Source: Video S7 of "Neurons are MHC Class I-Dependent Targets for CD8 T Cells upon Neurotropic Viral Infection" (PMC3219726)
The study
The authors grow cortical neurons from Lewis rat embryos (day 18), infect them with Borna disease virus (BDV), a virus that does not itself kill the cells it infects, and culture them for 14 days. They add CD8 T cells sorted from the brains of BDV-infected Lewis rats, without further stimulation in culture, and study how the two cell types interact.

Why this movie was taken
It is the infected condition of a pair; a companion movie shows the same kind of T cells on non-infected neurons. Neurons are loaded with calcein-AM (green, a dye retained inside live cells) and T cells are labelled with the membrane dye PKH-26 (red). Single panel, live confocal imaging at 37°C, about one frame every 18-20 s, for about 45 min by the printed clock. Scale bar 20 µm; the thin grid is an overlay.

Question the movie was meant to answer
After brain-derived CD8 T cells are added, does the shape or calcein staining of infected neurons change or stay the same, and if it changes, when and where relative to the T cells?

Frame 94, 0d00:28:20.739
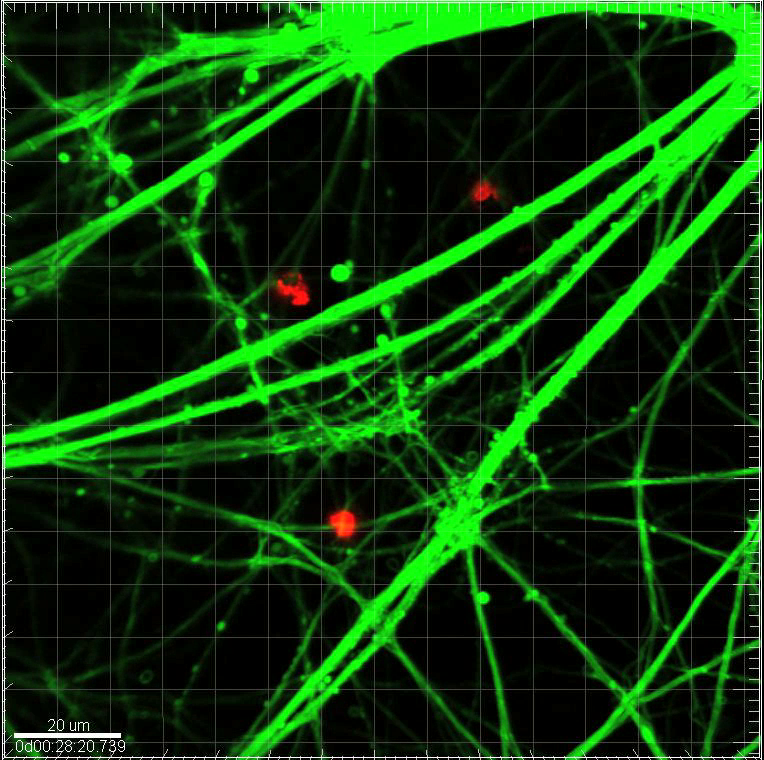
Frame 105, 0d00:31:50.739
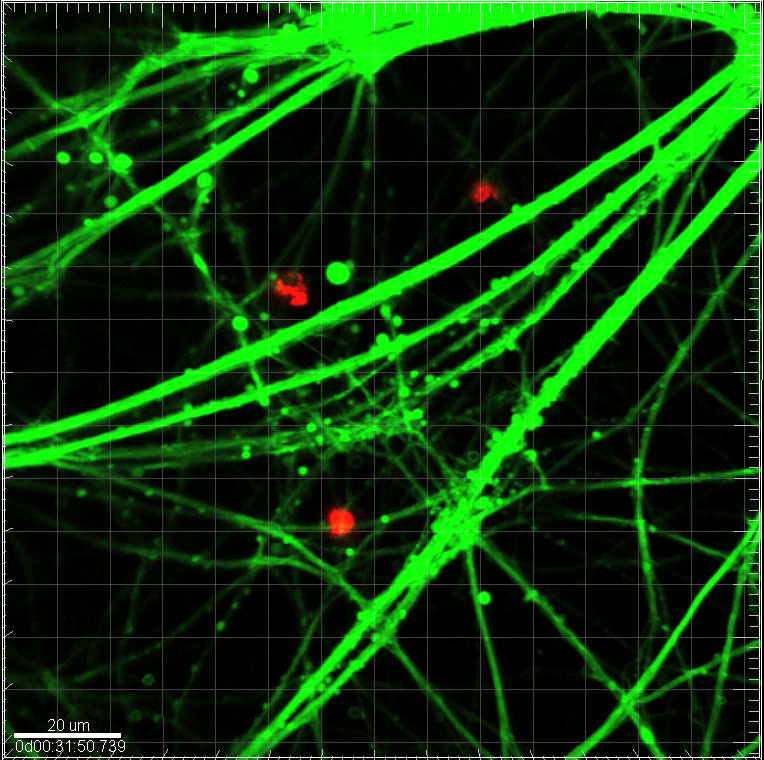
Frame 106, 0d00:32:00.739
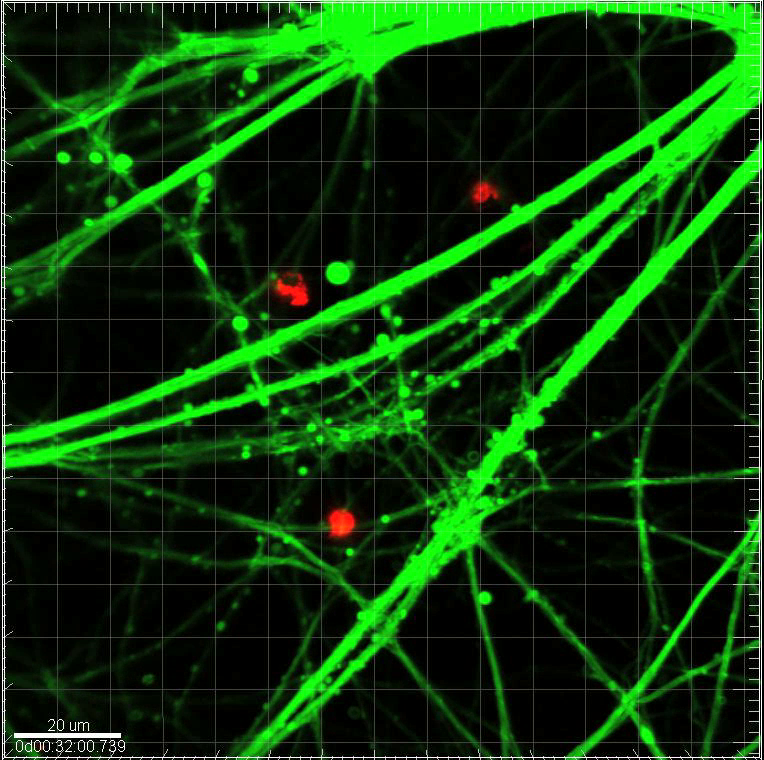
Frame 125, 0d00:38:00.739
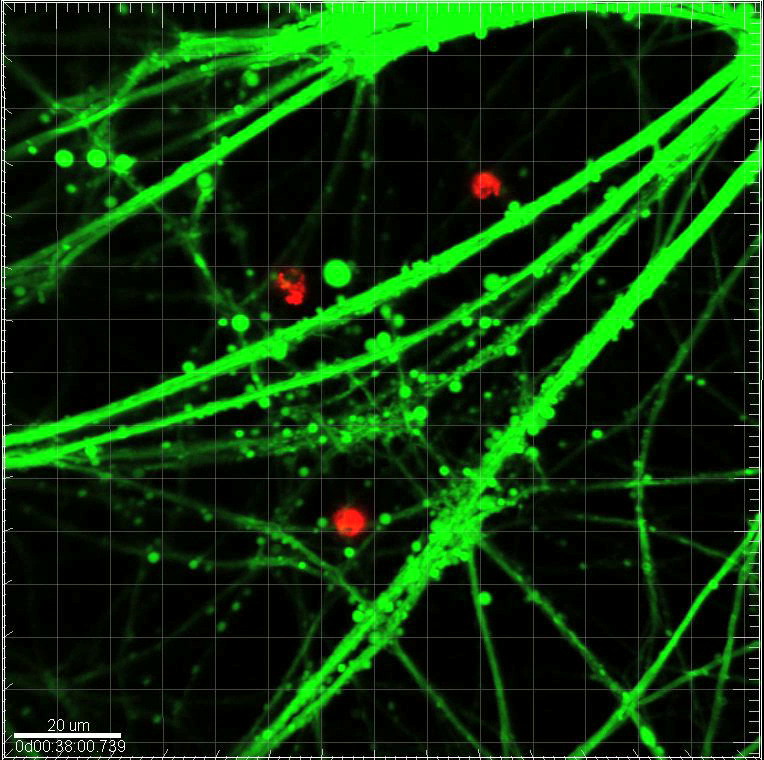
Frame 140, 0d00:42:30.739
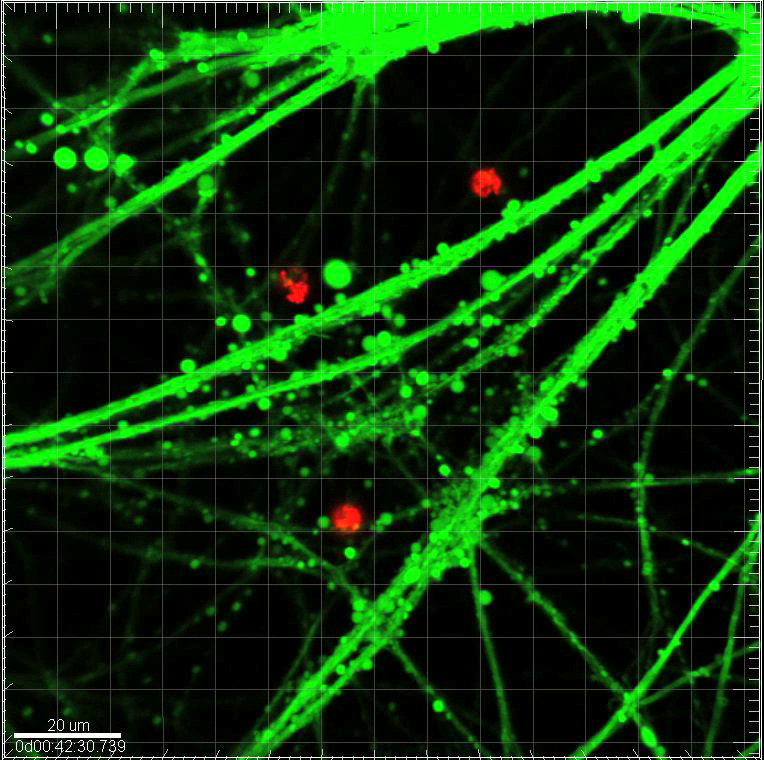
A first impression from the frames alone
Infected neurons bead across the network after a delay, without tracking visible T cell contact. Seen: neurites are mostly smooth at the start, become knobbly from about 25:40 and are heavily beaded by 38:00, including more than 50 µm from any visible T cell. The curved neurite under the lower T cell stays continuous despite its long apposition. The frame at 45:02, near the starting depth, confirms the beading is real. Established: a lytic hit at a synapse is usually thought of as local. Inference: a few contacts, some perhaps out of plane, may trigger a delayed injury carried through connected neurites, or a soluble factor or light acts on the whole field. The combination of latency, wide spread and spared contact site is the main unexplained feature.

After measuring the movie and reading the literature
Known delayed, network-wide neurite beading, not contact-centred
After about 25 minutes of filming with brain-derived killer T cells, virus-infected neurons grow bright beads across the network without strong clustering around the visible T cells, as the source paper itself reports.

What this movie cannot test comes first. The files hold no infected culture without T cells, no conditioned medium and no pathway block, so the cause and carrier of the injury stay inferred. It is one field with two or three visible T cells.

Seen: infected neurons become beaded, late and widely. Blob counts are 99 at frame 80, 106 at 25:40 and 239 at frame 147. The focal plane drifts, but it does not make the beads: counts rise within stretches without refocusing, and the final refocused frames hold 142-157 strong blobs against 40-47 early. The same measure does not rise in non-infected neurons over 65 min (201-221 late, 228-244 early). Onset is gradual, with a few upper-left swellings earlier, and drift may hide early beads.

Relation to T cells: of 211 new beads, 33 lie more than 50 um from every visible T cell, and birth time barely depends on distance to the two early cells (rho 0.11, p 0.10). Against this, beads are denser near T cells (8.7 against 1.9 per 100 um2 of neurite), and those near the upper-left cell are somewhat early. Random T cell pairs do as well in 6-23% of draws. The test detects planted centring over 10-30 um in 43 of 45 runs, but a fast gradient of 0.05 min/um in only 5 of 15. So strong centring on visible cells is excluded; a weak or fast one, or unseen T cells, is not. The reader's spared contact site fails: the neurite under the lower T cell beads on both sides of it.

Repeats: the volumetric infected movie S8 shows the same spread. S2 and S5 are infected but cannot judge it.

The source paper already reports all the main points: beading throughout the culture without noticeable proximity to T cells, and a delay of up to 30 min. Figure 4 shows this very field, and beading is markedly reduced by anti-MHC I, which makes light or infection alone unlikely as main cause. Figure 5 shows burst frequency peaking at 0.5 h, close in time to beading, and Figure 6 puts apoptosis later, at 4 h. The Discussion suggests hemichannels, untested. Collateral glutamate injury by CD8 T cells is known in slices.

Best explanation: MHC I-dependent recognition followed by a non-local stress response, about 75%. What is new is only the distance measurement, which agrees with the authors. Interest is low.

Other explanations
1. Hidden or earlier T cell contacts each causing local injury (about 17%). For: one drifting plane; densest and slightly early beads near the upper-left T cell (p 0.08-0.23); many T cells per culture in S2. Against: S8 is volumetric and its authors state no localisation; strong centring on visible cells would have been detected.
2. Light damage, perhaps greater in infected cells (about 4%). For: no T-cell-free infected control found. Against: anti-MHC I markedly reduces beading in infected neurons; S6 unchanged over 65 min, though its light dose may differ.
3. Focus drift creating apparent beads (about 2%). For: large drift and refocus steps. Against: rise from 99 to 150 between steps and excess at near-matched depth.
4. Culture decay or medium addition (about 2%). Against: anti-MHC I effect.

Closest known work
Nearest: PMC3219726 (source, opened): same movie, same delay, same spread and same lack of localisation. Left as new: only the birth-time and distance measurement with planted-signal test. PMC3853237 (opened, passages): CD8 T cell glutamate causes collateral neuronal death in slices; cites Medana 2001 for contact-site neurite breaks with spheroids like glutamate beading; differs in cells, antigen and readout (caspase-3 at 6 h). PMC1850471 (Medana 2001): tried, not in the open collection. PMC9960285 (opened, passages): live CD8-neuron coculture; no beading in the passages returned. PMC2930011, PMC10617772 (not opened): CD8 axon injury in demyelination models.

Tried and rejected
Sigma 3 blob filter counted crossings (327 at frame 1): dropped. 'Spared contact neurite': rejected. Contact centring from the density fall: not significant against random T cell pairs; planted centring was detected, a fast gradient of 0.05 min/um mostly not. S2 and S5 as repeats: not usable. Permutation cannot correct for unseen T cells. S6 end frames match the start only at r 0.78-0.85, so its depth match is imperfect. No closer paper in the searches.

